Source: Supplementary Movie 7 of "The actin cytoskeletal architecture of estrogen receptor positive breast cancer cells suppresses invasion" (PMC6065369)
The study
The authors ask how estrogen receptor (ER) activity affects the actin cytoskeleton, membrane movement and invasion of ER-positive human breast cancer cells, and whether EVL, an actin regulator of the Ena/VASP family, plays a part.

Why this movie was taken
It compares living MCF7 breast cancer cells expressing eGFP alone (control) or overexpressing EVL fused to eGFP, each with drug vehicle or the ER inhibitor fulvestrant. Four panels, left to right: eGFP + vehicle, eGFP + fulvestrant, eGFP-EVL + vehicle, eGFP-EVL + fulvestrant (the labels spell it "Vechicle"). The images are DIC, a transmitted-light method that shows surface relief in grey; no fluorescence is displayed, so eGFP and EVL cannot be located here. According to the methods, fulvestrant is used at 100 nM and cells are imaged 72 h after plating. Frames were acquired at 1 per second for about 45 min; a clock in minutes is at top right. Scale bar (bottom right) 10 µm. The picture is dark in the first and last frames.

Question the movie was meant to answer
How does the cell edge behave over time in each of the four conditions, and do they differ?

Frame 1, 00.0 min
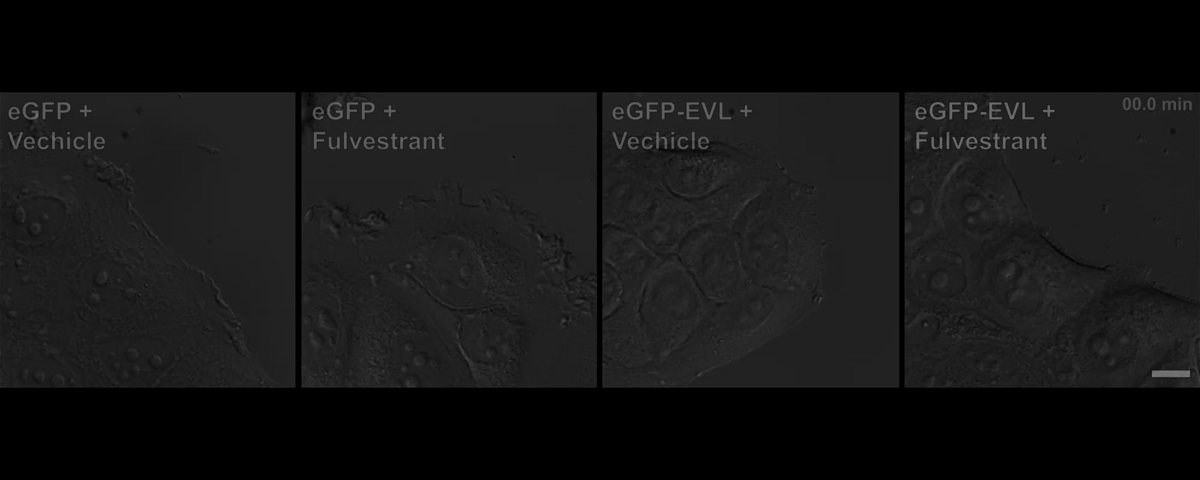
MCF7 cells are epithelial breast cancer cells that grow as cohesive islands, so each cell has junctions with its neighbours and, at the island rim, a free edge where actin can drive the membrane outward. In other cells, branched actin polymerisation pushes out thin lamellipodia, and protrusions that fail to adhere lift and fold back as ruffles; actomyosin bundles along the edge can restrain this. Ena/VASP proteins such as EVL promote filament elongation and bundling, so extra EVL could either fuel protrusion or strengthen the restraining actin. Fulvestrant blocks ER and promotes its degradation, and the four conditions test whether losing ER activity changes the edge and whether added EVL overrides that change.

The islands already differ at their rims. Control cells on vehicle have a fairly straight margin with narrow folds, whereas eGFP cells on fulvestrant carry thick, crumpled relief around much of theirs, probably ruffles. EVL cells on vehicle are packed along clear cell-cell borders and spread a broad, thin, mostly smooth lamella; EVL cells on fulvestrant have a smooth, inwardly curved edge, suggestive of tension. Whether these edges are ruffling, advancing or static needs later frames, and each condition is represented by one field.

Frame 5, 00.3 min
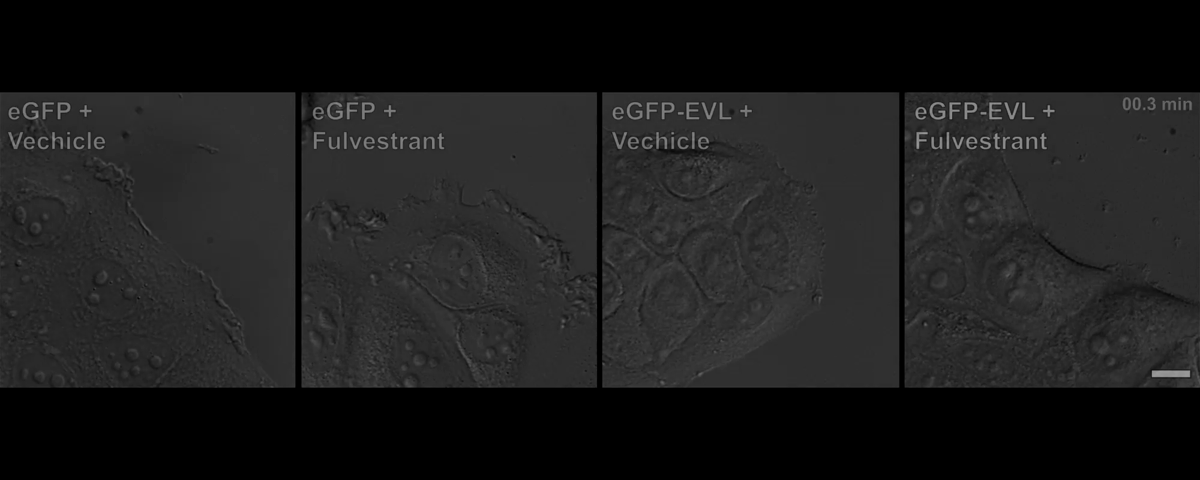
Over these roughly 18 seconds no island advances or retracts measurably, and the overall brightening is the movie fading in rather than a cell response. The clearest change is in the eGFP cells on fulvestrant, whose crumpled folds shift shape along the upper and outer rim while the margin beneath, including its small notch, stays put. Subtle remodelling within seconds supports the earlier guess that these are ruffles, probably sheets of membrane that actin assembly keeps pushing up without anchoring to the substrate. The control folds alter only slightly.

Both EVL islands hold their edges and cell-cell borders unchanged, including the broad lamella on vehicle and the inward curve on fulvestrant. That fits a stable or tension-bearing rim, but the interval is too short to exclude slow movement.

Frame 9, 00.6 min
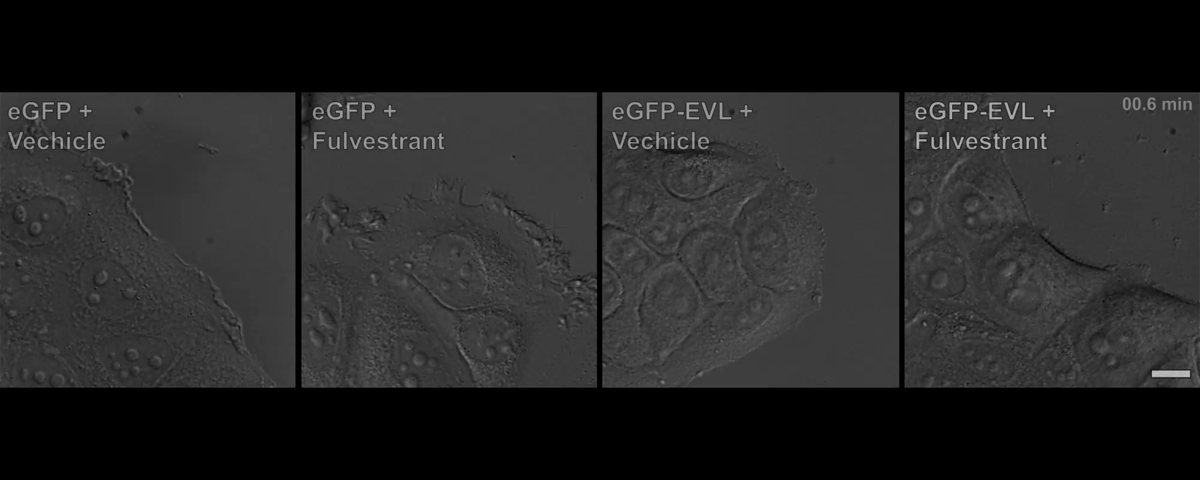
The eGFP cells on fulvestrant keep reworking their dorsal folds without gaining ground. Over another 18 seconds the crumpled relief along the outer rim and beside the notch rearranges, while the notch and the cell body behind it hold position. This persistence strengthens the ruffle reading: actin is probably assembling and turning over within the folds, but little of that push becomes adherent, forward-moving lamella. The control folds also change shape slightly along an otherwise fixed margin, so edge activity is not unique to fulvestrant; the difference so far looks like one of extent.

The EVL islands remain quiet. On vehicle, the cell-cell borders and the outline of the thin lamella keep their shape as the picture brightens, and on fulvestrant the inward-curved rim stays smooth. A contractile or bundled actin edge would explain this, but DIC shows neither filaments nor force, and half a minute cannot rule out slow spreading.

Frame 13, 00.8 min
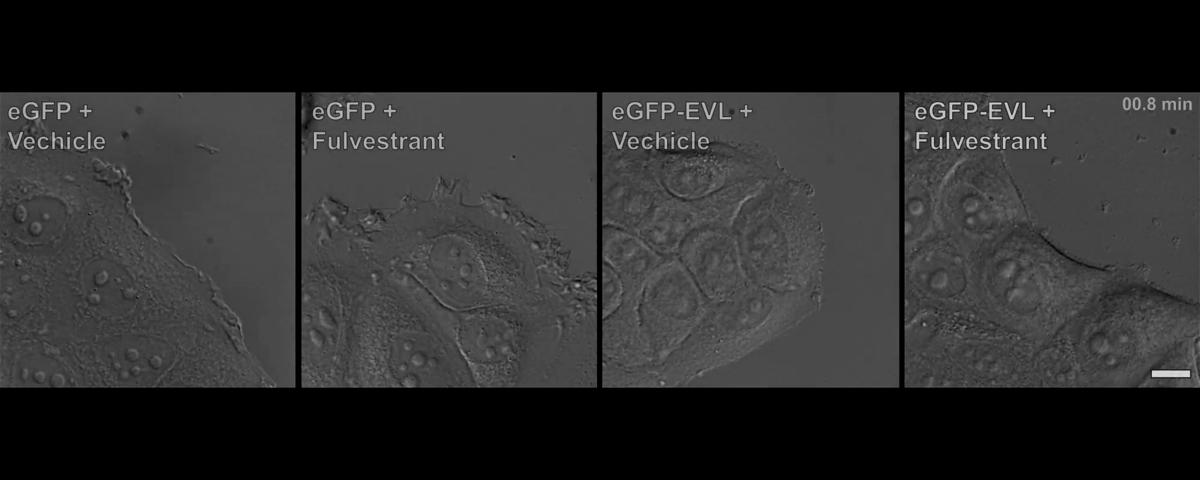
The eGFP cells on fulvestrant are still the most active, and they begin to rework the frayed membrane beside the notch. In about 12 seconds its spikes draw together into two leaning peaks and the notch's upright side wall loses its upper part, while the notch floor and the cell body behind it stay in place. Those points could be membrane held up by bundled actin, or simply parts of the rim left behind where neighbouring membrane pulled back. The crumpled relief along the outer rim shifts slightly again, and the control's narrow folds change even less.

The EVL cells on vehicle keep their cell-cell borders and lamella edge, and the small granules in the thin lamella also hold position, so there is no visible sign of rapid rearward flow or streaming there. Granules need not move with actin, however, so filament turnover could continue unseen. The inward-curved rim of the EVL cells on fulvestrant is unchanged too, compatible with tension but not a test of it.

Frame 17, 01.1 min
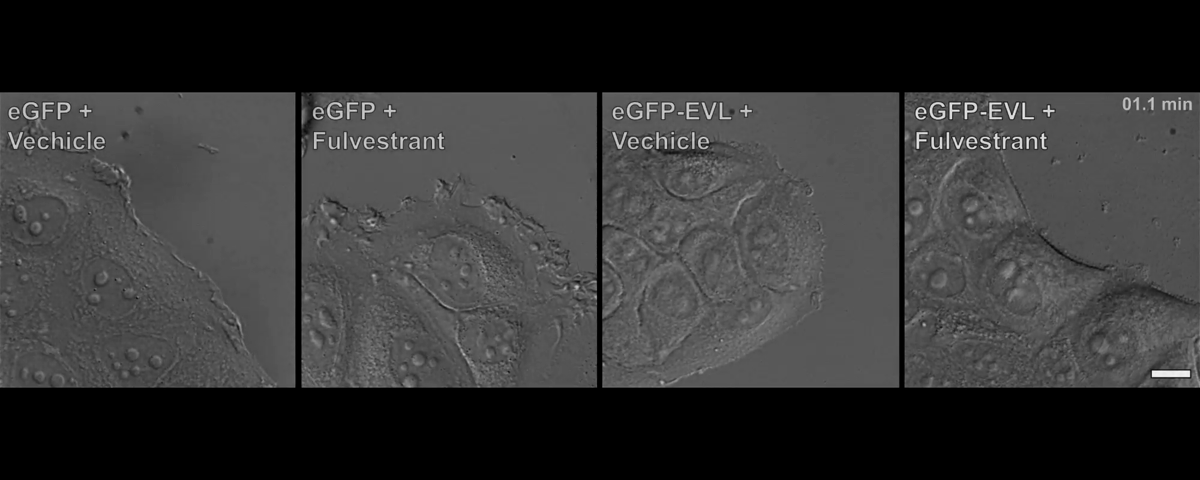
The eGFP cells on fulvestrant now fold down some of the membrane they had raised. Over about 18 seconds one of the leaning peaks beside the notch crumples into a compact fold, while a thin peak remains next to it. My earlier suggestion that these were points left behind by retracting membrane now looks less likely, because retraction fibres are normally held to the substrate; a free sheet stiffened by actin, bending back as its support is lost or reorganised, fits better. The notch floor and cell body hold position, but the notch's side wall is gone and fine strands from the peak reach over the gap, so this is ruffle turnover rather than withdrawal of the cell. Near the far end of the outer rim, a single fold lengthens to about 10 µm across the flat lamella, probably a dorsal ruffle rising from the upper surface.

The control folds change only slightly. In the EVL cells on vehicle, the borders and lamella stay put, and on fulvestrant the curved rim stays smooth, ending in a thin sheet roughly 10 µm wide beside the neighbouring cell. The quiet EVL edges therefore persist past a minute, though slow movement remains possible.

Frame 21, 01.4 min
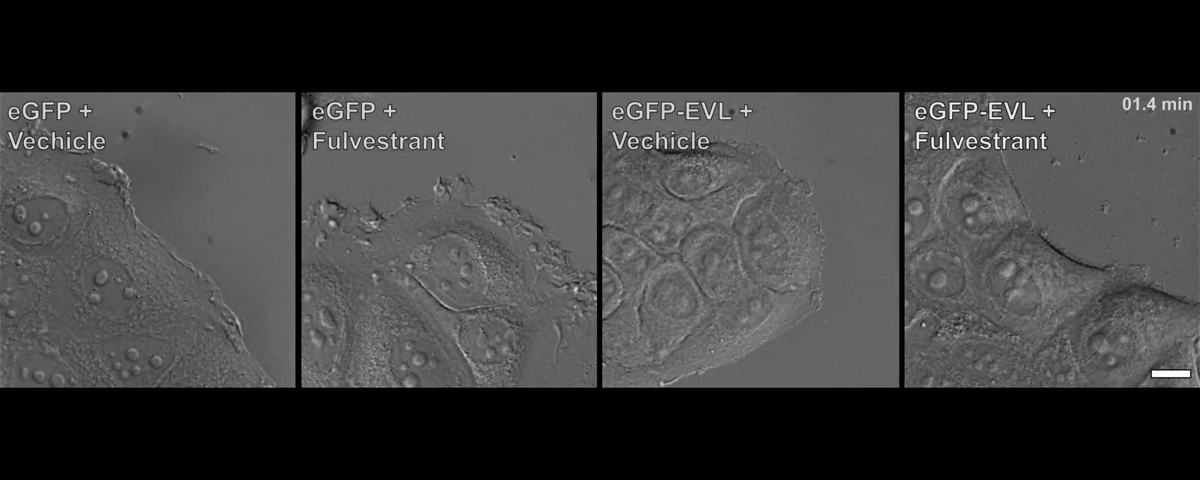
The EVL cells on vehicle keep their cell-cell borders and lamella edge fixed while their interior stays mobile. Of two granules lying close together behind the lower lamella, one shifts by roughly 1 µm in about 18 seconds, while its neighbour barely moves. This qualifies my earlier remark that granules here hold position. Because the two behave independently, this is probably a vesicle jostling or being transported along the cytoskeleton rather than bulk flow of the actin sheet. A quiet edge therefore does not mean a quiet cell.

The eGFP cells on fulvestrant begin to protrude into the upper-rim notch: from the thin peak, a faint sheet with fine strands now reaches sideways over the empty floor, beside the compact fold, while the crumpled outer rim rearranges. The sheet has no visible relief of its own yet, so it is probably fresh, thin, actin-driven membrane. Control folds change little. In the EVL cells on fulvestrant, the inward-curved edge stays smooth, and the thin sheet where the arc ends keeps its extent, so neither stretch of rim is measurably advancing or withdrawing.

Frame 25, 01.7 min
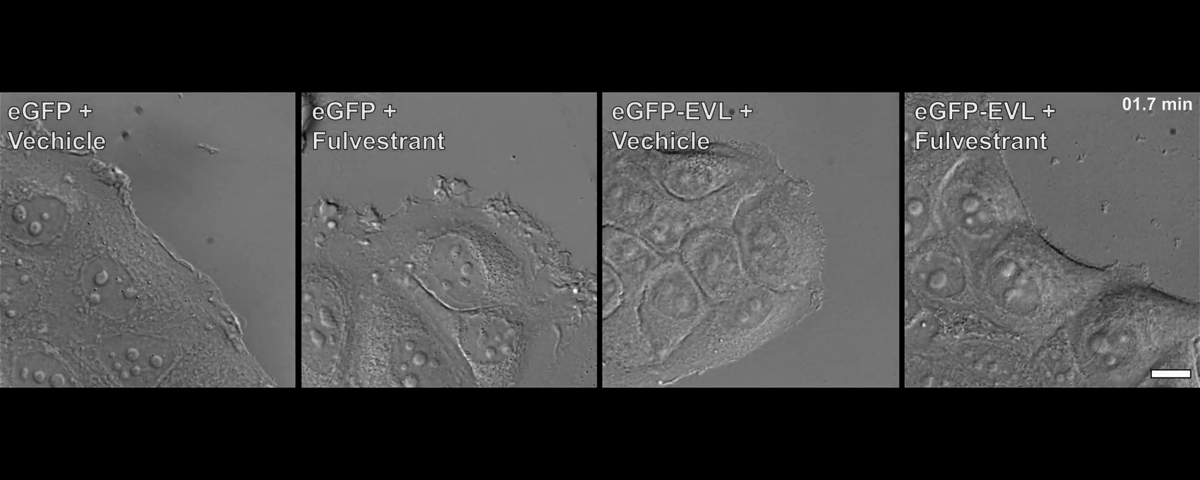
The eGFP cells on fulvestrant extend one stretch of rim sideways. The faint sheet beside the compact fold now stands about 3 µm into the upper-rim notch and carries a folded, raised outer edge, while the notch floor beneath is still visible. The membrane therefore seems to advance first and lift almost at once, as expected if actin pushes it out faster than adhesions can hold it. The rest of the rim alters its crumpled outlines without advancing, and the control folds change only slightly.

In the EVL cells on vehicle, the same granule behind the lower lamella hardly moves at first, then jumps about 1 µm back almost to where it began, while its neighbour stays put. An excursion and return fits a vesicle confined in a loose cage of cytoskeleton, perhaps tugged by motors, better than directed transport. It also argues against the rearward flow of a coherent actin sheet, which would carry material steadily inward. The cell-cell borders and lamella edge show no comparable displacement. In the EVL cells on fulvestrant, the curved rim remains smooth, and the thin sheet beside the neighbouring cell persists without spreading.

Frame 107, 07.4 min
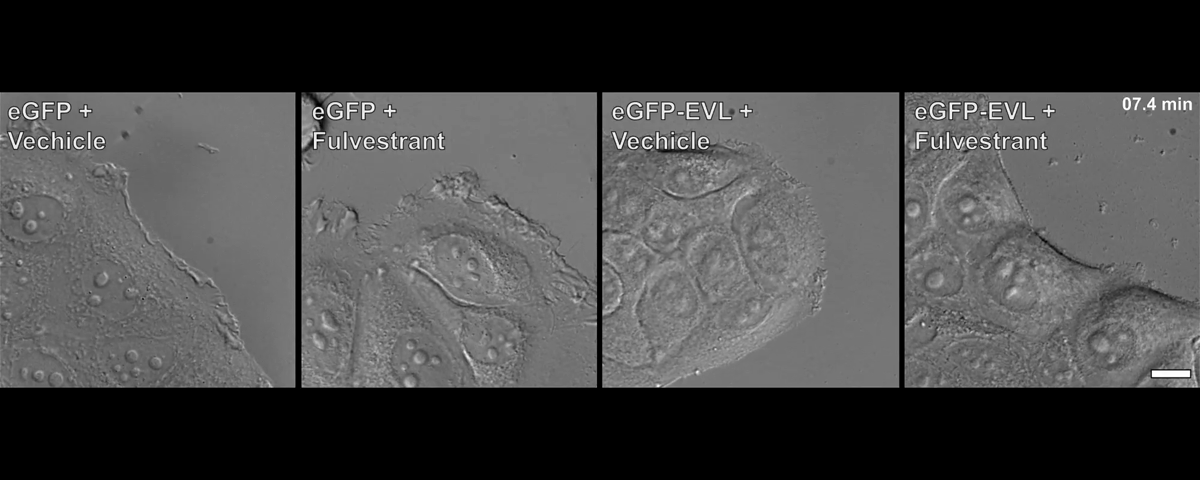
The eGFP cells on fulvestrant now turn ruffling into some local protrusion. Growing folds close the upper-rim notch by about 3 min. At a second notch, where the ruffling cell meets its neighbour, the rim first stays a smooth, inward-curved arc; from about 4 min it sprouts fine spikes, then a thin sheet, which crumples into small folds by 7.4 min. This sequence probably reflects bursts of actin assembly that extend membrane and then lift or buckle it. Two rounded bodies behind the rim also disappear, the first by about 3.6 min; collapsing dorsal folds or fluid-filled macropinosomes are both possible. Along the outer rim, folds keep forming at the edge and travel inward at roughly 2 µm/min, as ruffles carried by rearward actin flow would.

The control cells rework their narrow folds along a nearly stationary margin, with inward travel of only about 1 µm/min. In the EVL cells on vehicle, the lamella edge holds its position, but a short spike at about 4 to 6 min and then a small crumpled ruffle appear where a cell-cell border reaches the rim. On fulvestrant the smooth arc persists, and the thin sheet at its end makes tiny folds without changing its extent.

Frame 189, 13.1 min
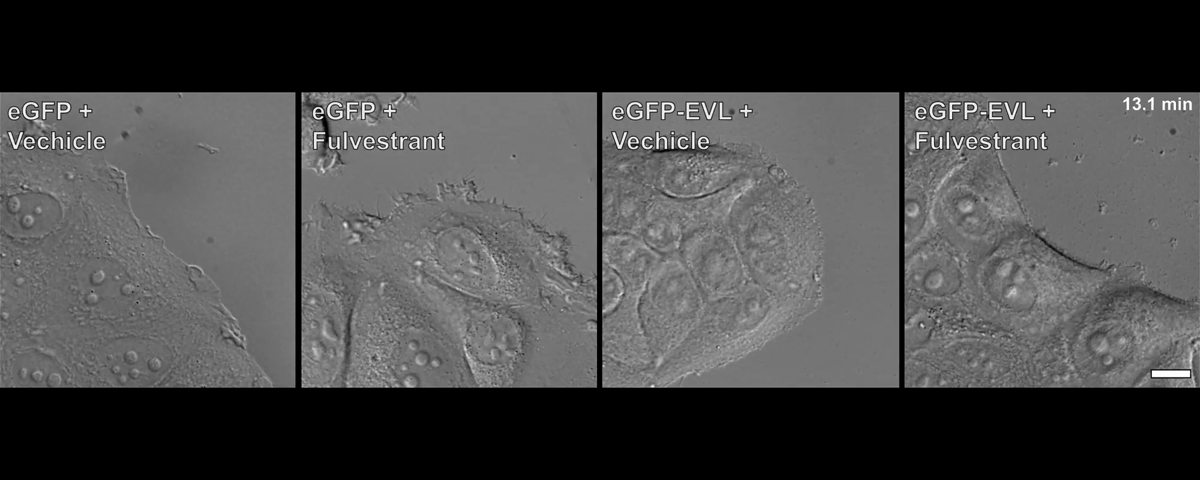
The eGFP cells on fulvestrant are sorting their protrusions into two fates, a thin sheet that stays out and folds that collapse inward. Between about 7 and 10 min, a low sheet fills part of the notch beside the neighbouring cell, gaining a micron or so, while the tall folds beside it lean back and merge. By 12 to 13 min they have broken into compact lumps a few microns behind the rim. This inward path fits ruffles carried back by actin flow and contraction, perhaps trapping fluid as macropinosomes. From about 10 min, fine spikes several microns long project from the rim, probably filopodia because they arise where no membrane has withdrawn. The raised border below the nucleus also flattens, through relaxation or a focus shift.

Control cells raise one more ridge along most of the mid-margin near 10 to 11 min, then lower most of their folds along an unmoved edge, so their ruffling wanes. EVL cells on vehicle keep ruffling at one rim spot, where a cell-cell border reaches the edge: it throws out forked spikes about 3 µm long near 10 to 11 min, then shrinks to a small lump. On fulvestrant the arc holds. The EVL edges are quieter, not inert.

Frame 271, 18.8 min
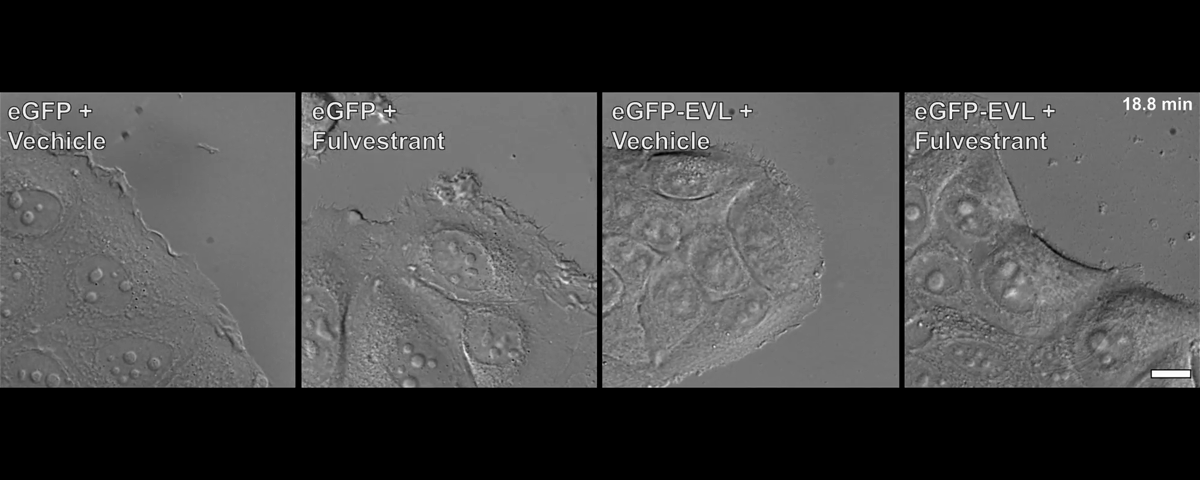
The eGFP cells on fulvestrant use up one set of protrusions and raise another farther along the same rim. The lumps behind the notch shrink and are gone by 15 min, as collapsed folds or shrinking macropinosomes would do. The fine spikes lengthen, lean and cross one another until about 16 min, then mostly vanish, so they are probably short-lived filopodia bending back as their actin bundles lose support. From about 17 min the upper rim piles its folds into a tall, compact cluster, and a smooth rounded swelling appears beside the notch. That swelling seems to follow an earlier fold, which favours a closing ruffle, though a pressure-driven bleb is possible.

Control cells start ruffling again: their mid-margin is low at 15 to 16 min, then carries a chain of narrow folds by 18.8 min, so the waning I described was only a pause.

The EVL cells on vehicle also begin a small bout. Low, dark folds rise along the lower lamella edge from about 16.5 min and shift slightly inward, while the upper rim draws back by about 1 µm; slow retraction and shallow ruffling thus occur without the tall folds seen in eGFP cells. The EVL arc on fulvestrant keeps its outline.

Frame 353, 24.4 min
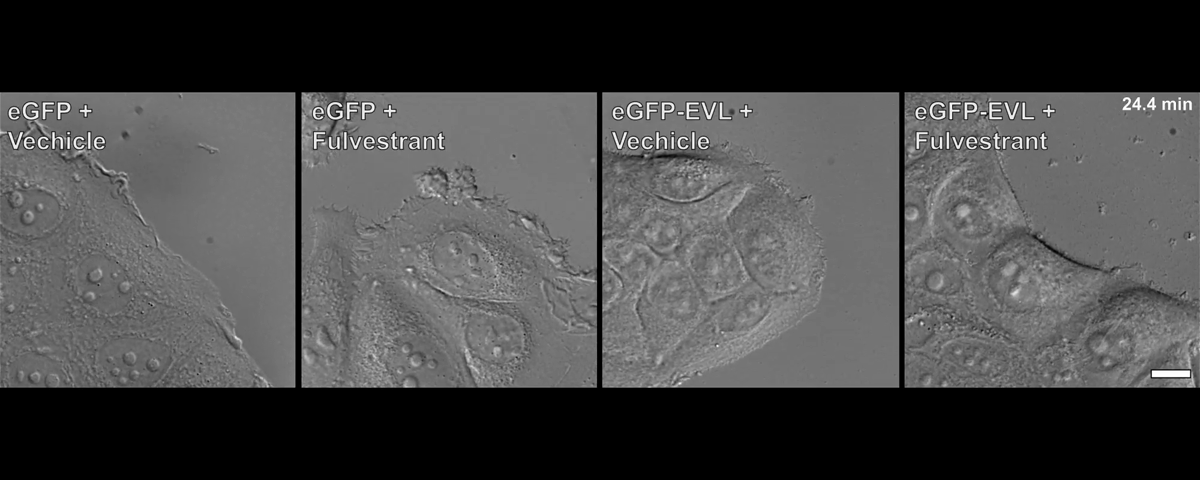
The eGFP cells on fulvestrant convert a swollen stretch of rim into a thin sheet that stays out. The rounded swelling beside the notch shrinks by 19.7 min and is gone by 20.6 min. A low sheet then occupies its former ground, so the membrane seems to settle rather than withdraw; this fits a collapsing ruffle or bleb and does not decide between them. The sheet keeps a scalloped edge of points joined by inward arcs and barely advances, probably because adhesions anchor the points while tension pulls the spans between them. Fine, near-parallel ridges form on its flank, possibly wrinkles or actin bundles under strain. Farther along, the tall fold cluster persists and splits into two lumps, yet the folds within it run inward at about 4 µm/min. Its lasting outline is therefore a steady turnover of new ruffles, not a static structure.

Control cells run ridges along much of their mid-margin until about 23 min, then smooth its lower part while folds gather at its upper stretch, continuing their cycling without clear advance. EVL cells on vehicle make only small, jagged rim changes, and on fulvestrant the arc persists.

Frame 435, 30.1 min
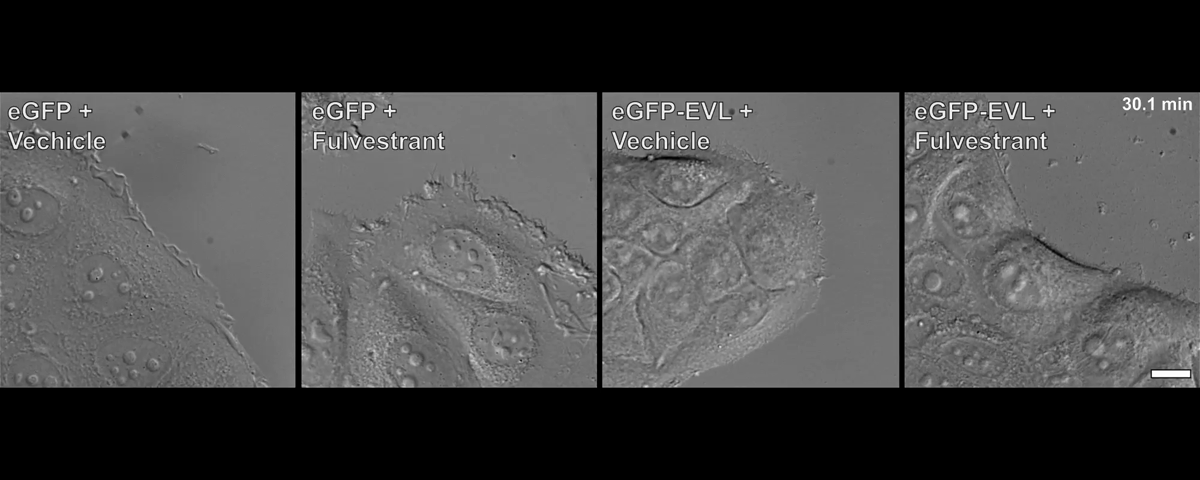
The control cells go through a burst of ruffling, extending membrane at the upper rim and then folding it back without gaining ground. Near 25.4 min a faint, thin sheet stands 2 to 3 µm beyond the existing fold; by 26.4 min the rim carries two parallel ridges that fork at one end, and by 27.2 min these have drawn together. The folds then broaden into loops enclosing flat patches by 30.1 min. This probably reflects actin assembly pushing out a weakly attached sheet that lifts and folds back.

The eGFP cells on fulvestrant take down their tall fold cluster, mostly after 27 min, leaving low lumps and short spikes, while folds crumple again near the notch. Its persistence was therefore temporary, and ruffling differs from the control more in extent than in kind.

In the EVL cells on vehicle, a cell-cell border near the upper rim bends into a hook, so their borders are not fixed; the rim adds only small points. On fulvestrant, the EVL arc still holds.

